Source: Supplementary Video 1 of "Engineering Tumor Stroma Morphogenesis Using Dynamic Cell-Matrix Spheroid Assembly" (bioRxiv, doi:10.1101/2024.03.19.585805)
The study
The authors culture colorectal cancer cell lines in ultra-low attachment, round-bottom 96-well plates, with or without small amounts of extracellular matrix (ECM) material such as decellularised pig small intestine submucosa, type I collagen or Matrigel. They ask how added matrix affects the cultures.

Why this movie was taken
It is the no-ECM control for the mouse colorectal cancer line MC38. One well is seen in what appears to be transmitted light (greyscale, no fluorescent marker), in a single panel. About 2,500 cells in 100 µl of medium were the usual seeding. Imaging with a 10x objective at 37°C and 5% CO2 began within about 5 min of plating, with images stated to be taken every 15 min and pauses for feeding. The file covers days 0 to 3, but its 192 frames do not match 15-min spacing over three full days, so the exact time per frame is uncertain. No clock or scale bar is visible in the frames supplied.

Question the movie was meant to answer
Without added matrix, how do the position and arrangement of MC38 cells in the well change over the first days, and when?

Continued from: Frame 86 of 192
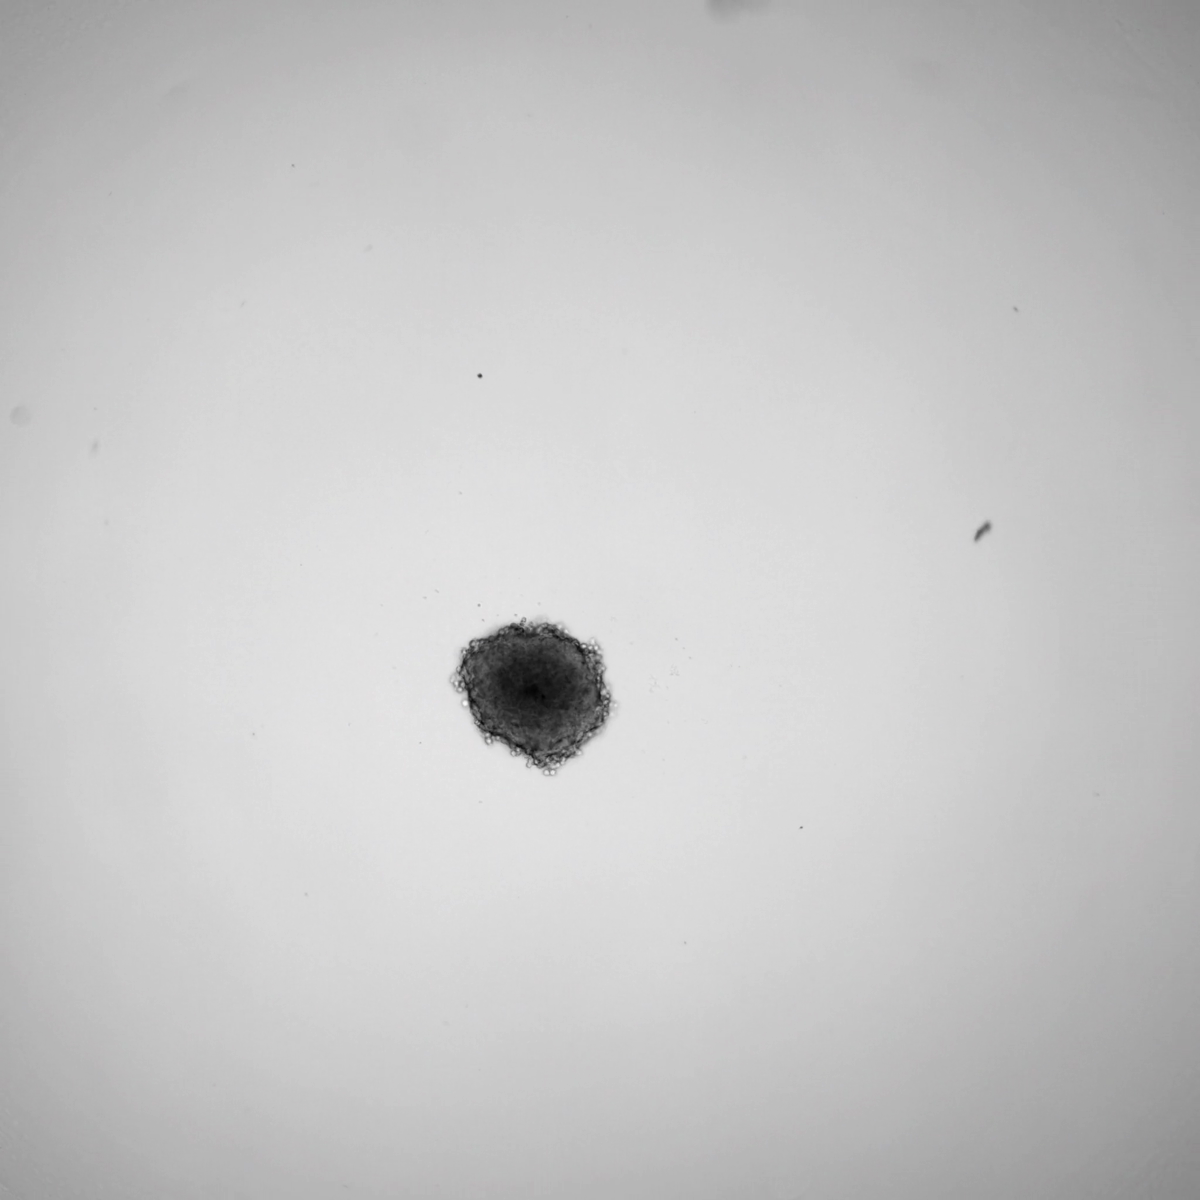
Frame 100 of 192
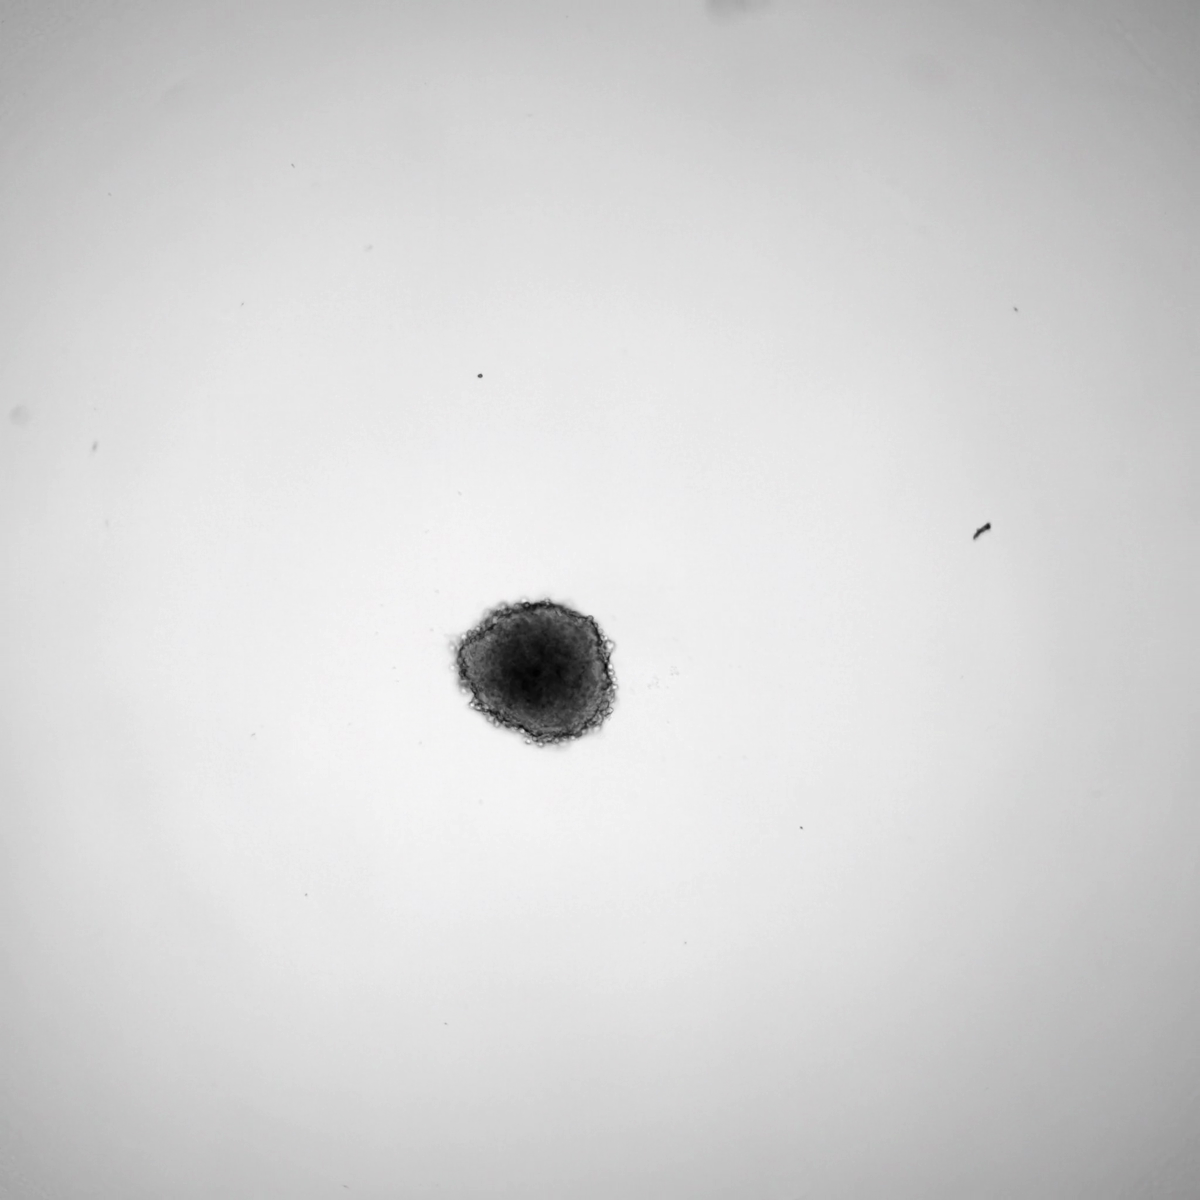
The MC38 spheroid has moved from gathering cells to refining its surface while slowly enlarging. The blunt point that still marked one end at frame 88 flattens into the outline by about frame 93. A small peak of round cells on the opposite side stands out at frame 91, then sinks to a nearly even edge by frame 100. Fewer loose cells now protrude, so rim cells are probably gaining neighbours and being drawn in by maturing junctions and cortical tension, although some could have been shed or turned out of view.

The projected area rises by about 8%, with both axes lengthening by a few per cent, and the dark core broadens even against a brighter background. No free cluster is seen docking in this interval, so cell division or growth probably contributes, although flattening or tipping could add to the outline. In another mouse carcinoma line, 4T1, growth also overtakes compaction after about 24 h (PMC6361217). Darkness alone does not indicate a necrotic core. The body also shifts slightly up and down the well floor without deforming much, so it now moves as one unit, still weakly anchored.

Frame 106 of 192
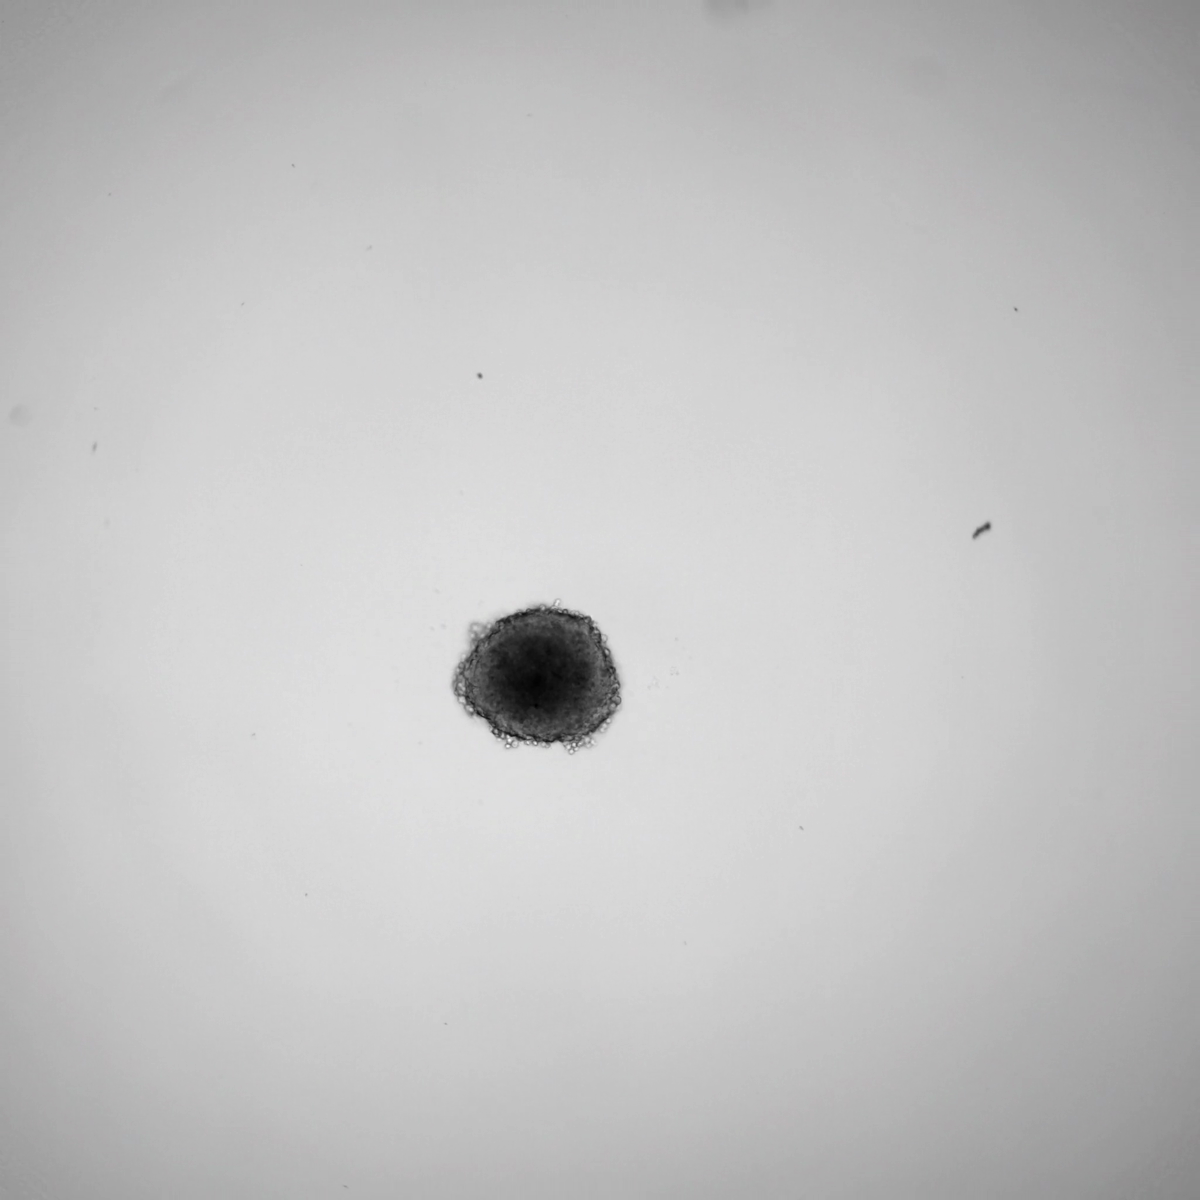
The MC38 spheroid is holding its core together while its outermost cells stay loosely bound, so the surface refinement I described at frame 100 is not a steady, one-way process. Small clumps of round cells come to stand out along the lower rim by about frame 103. A blurred knob also appears on the upper flank and persists to frame 106. Its blur places those cells outside the focal plane, so rolling has probably brought existing surface cells into profile. Local loosening, mitotic rounding or extrusion of dying cells could also contribute, but none can be identified here.

The blunt end swings downward and the outline becomes slightly wider and shorter, mostly by frame 103, with little change afterwards. That suits a weakly anchored body turning or tipping better than renewed contraction. The dense interior stays intact throughout, so junctions there are probably much firmer than those holding the rim cells, which have few neighbours.

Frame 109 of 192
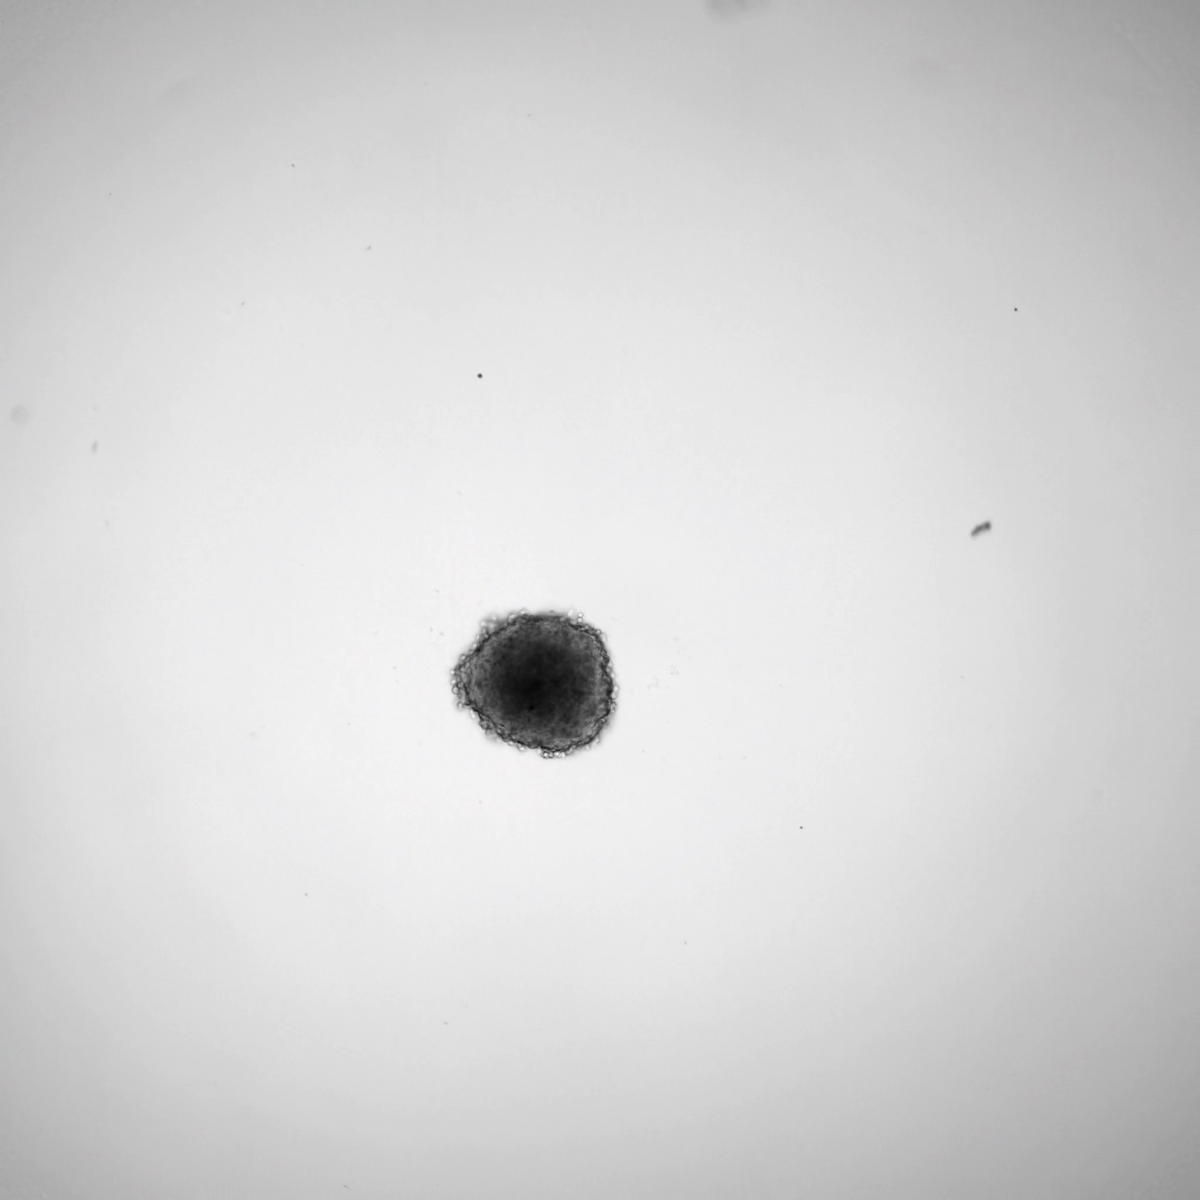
The MC38 spheroid is turning slowly as one piece while some of its loose surface cells become less prominent. A small protrusion on the upper rim, the blurred knob on the upper flank and a clump on the lower rim all shift the same way around the centre, by perhaps 10–20 degrees. This shared movement means the rim cells are carried with the body rather than crawling independently, and it supports weak anchorage to the well. Fluid movement or uneven traction could drive the turn.

The lower clumps shrink, and the upper knob spreads into a low, blurred fringe by frame 109. Their cells may be gaining neighbours and being pulled flat by cortical tension, but tipping out of profile or shedding could look similar. The overall width barely changes and one end stays blunt, so there is no clear further compaction or growth. The slightly paler core accompanies a brighter background and does not show loosening inside.

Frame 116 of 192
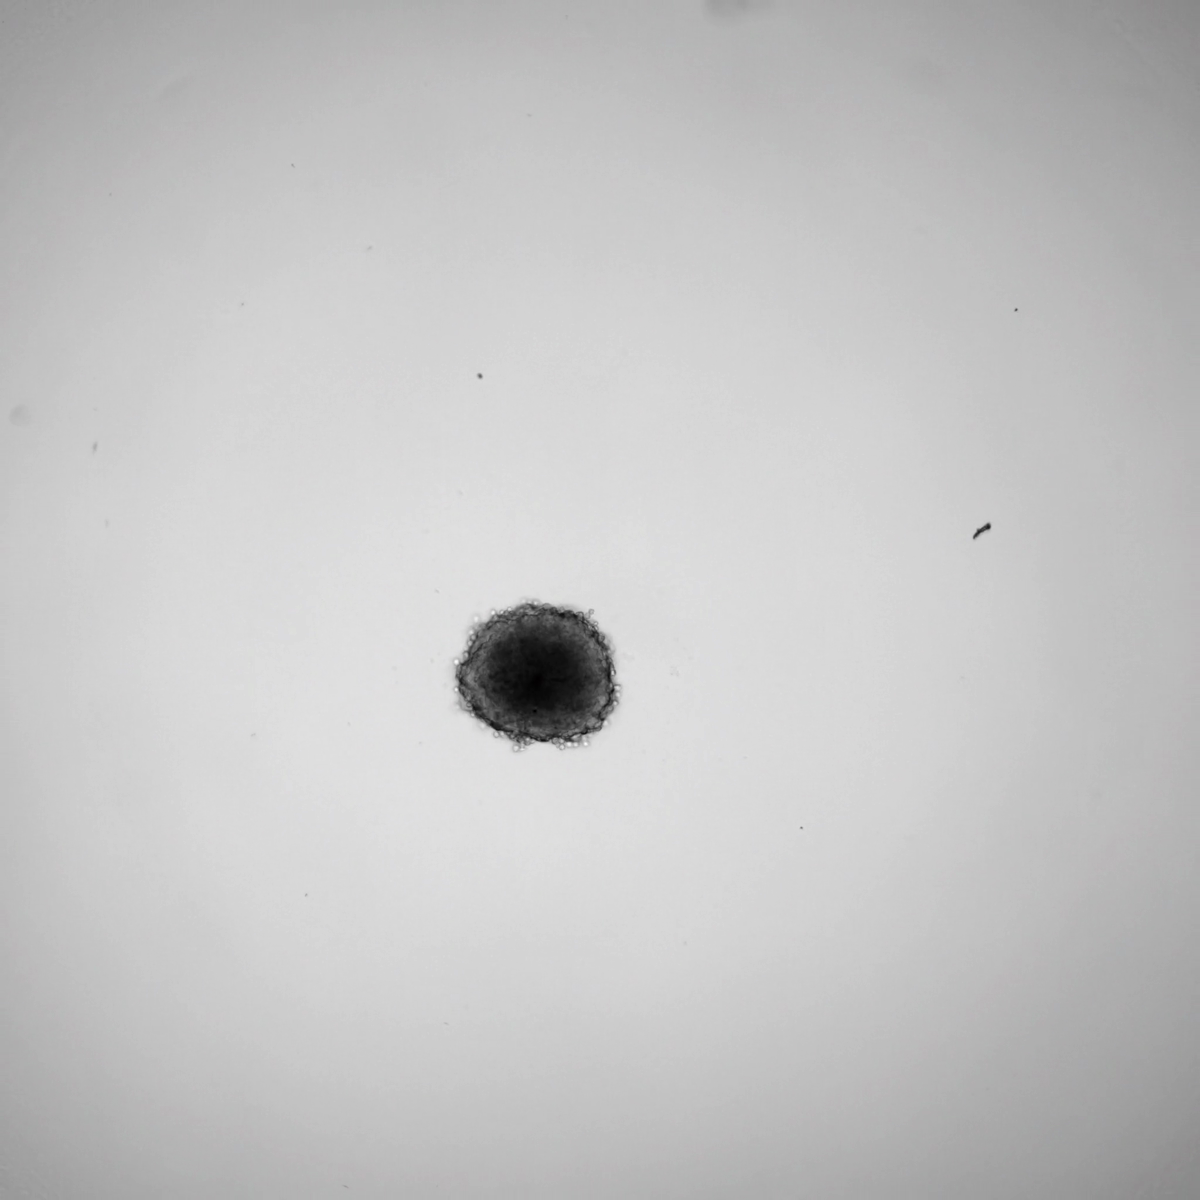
The MC38 spheroid is smoothing one shoulder without becoming rounder overall. The blunt, tapered end that has stood out on the same side since about frame 101 is still clear at frame 111, with a sloping upper shoulder. By frames 113–114 the shoulder has filled out, and by frame 116 the dense body has a broader, nearly continuous curve. Cortical tension and cells exchanging neighbours could round it this way, but the ratio of long to short axis stays near 1.14 and much of the change falls between frames 111 and 113, so a small roll bringing a fuller side into profile is the likelier reading.

The projected area hardly changes, giving no clear sign of growth or further compaction; the darker core accompanies dimmer illumination. Round cells still bead the rim, and small clumps hang from the lower edge, so the surface fringe remains loosely bound around a cohesive interior. By frame 116 the body has also shifted slightly upward as a unit, again consistent with weak anchorage to the well.

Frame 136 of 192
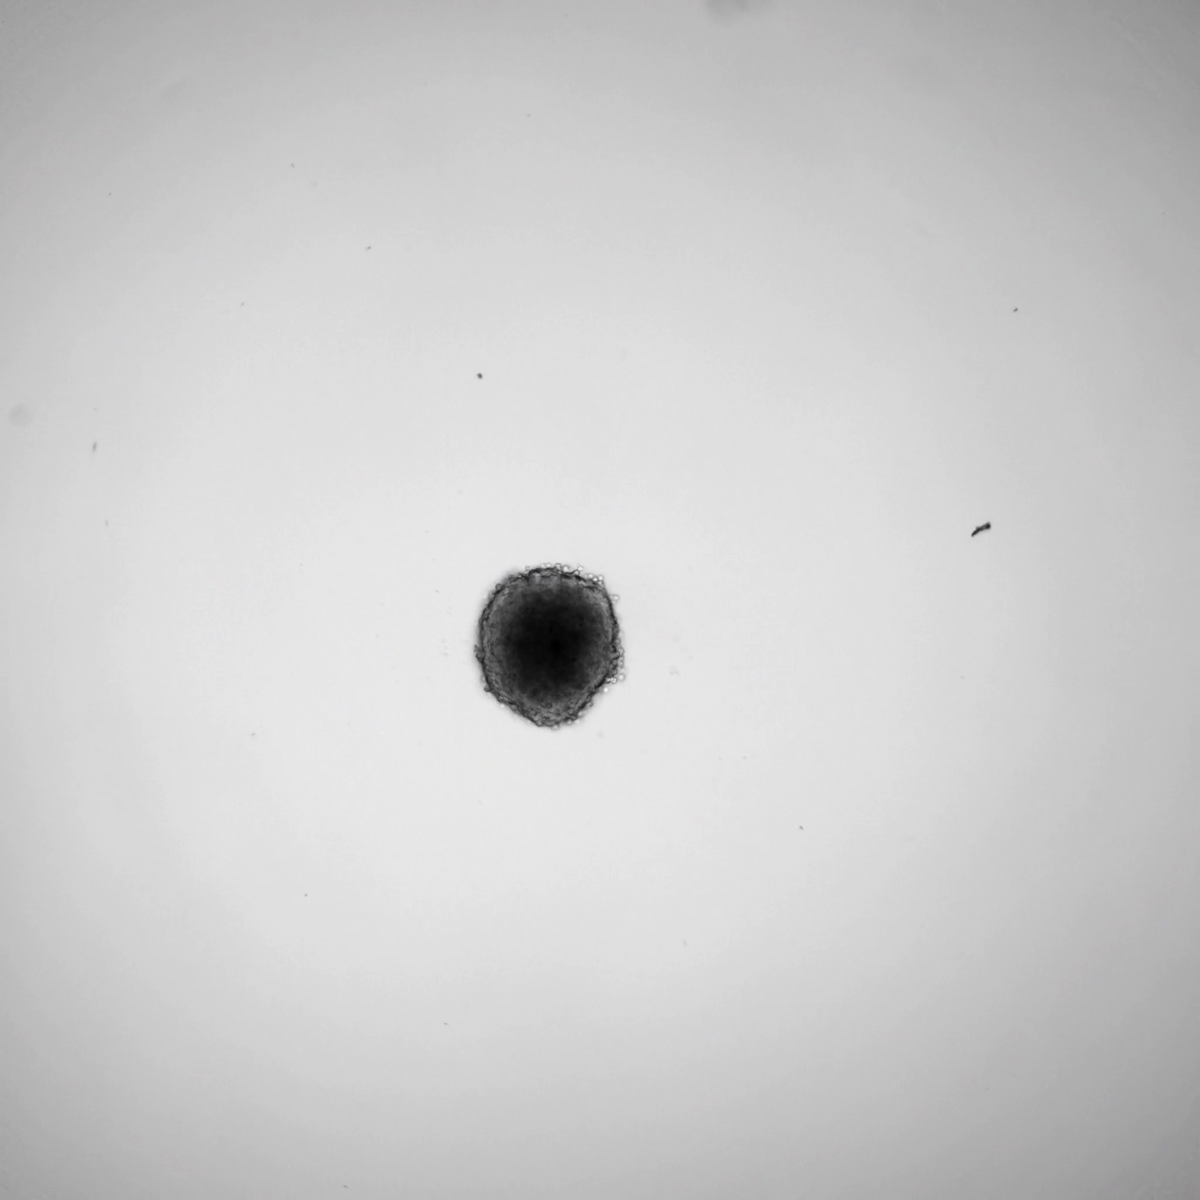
The MC38 spheroid turns abruptly as one cohesive body, with little sign of further contraction or growth. The tapered end, distinct again during frames 126–130, still points sideways at frame 130, then swings to the lower side at frames 131–132 and straight down by frame 133, about a quarter circle in three or four frames (roughly an hour). Clumps on the lower rim swing round to the adjoining flank, and a dark particle carried within the body turns the same way, so the spheroid rotates in the plane of the well rather than merely tipping. From frame 133 to 136 it also climbs the well by about a fifth of its diameter, while specks in the well stay put.

So sudden a turn after some 15 frames with little net rotation fits a weakly anchored, uneven body slipping to a new resting position, or being nudged by fluid; steady self-driven rotation is less likely. The taper's return shows that the smooth contour at frame 116 was at least partly a matter of view.

The projected area rises by only about 2%, so any division is small, offset by packing or cell loss, or hidden in depth. Fewer round cells protrude along much of the rim, suggesting slow incorporation, although shedding or rolling out of profile is possible.

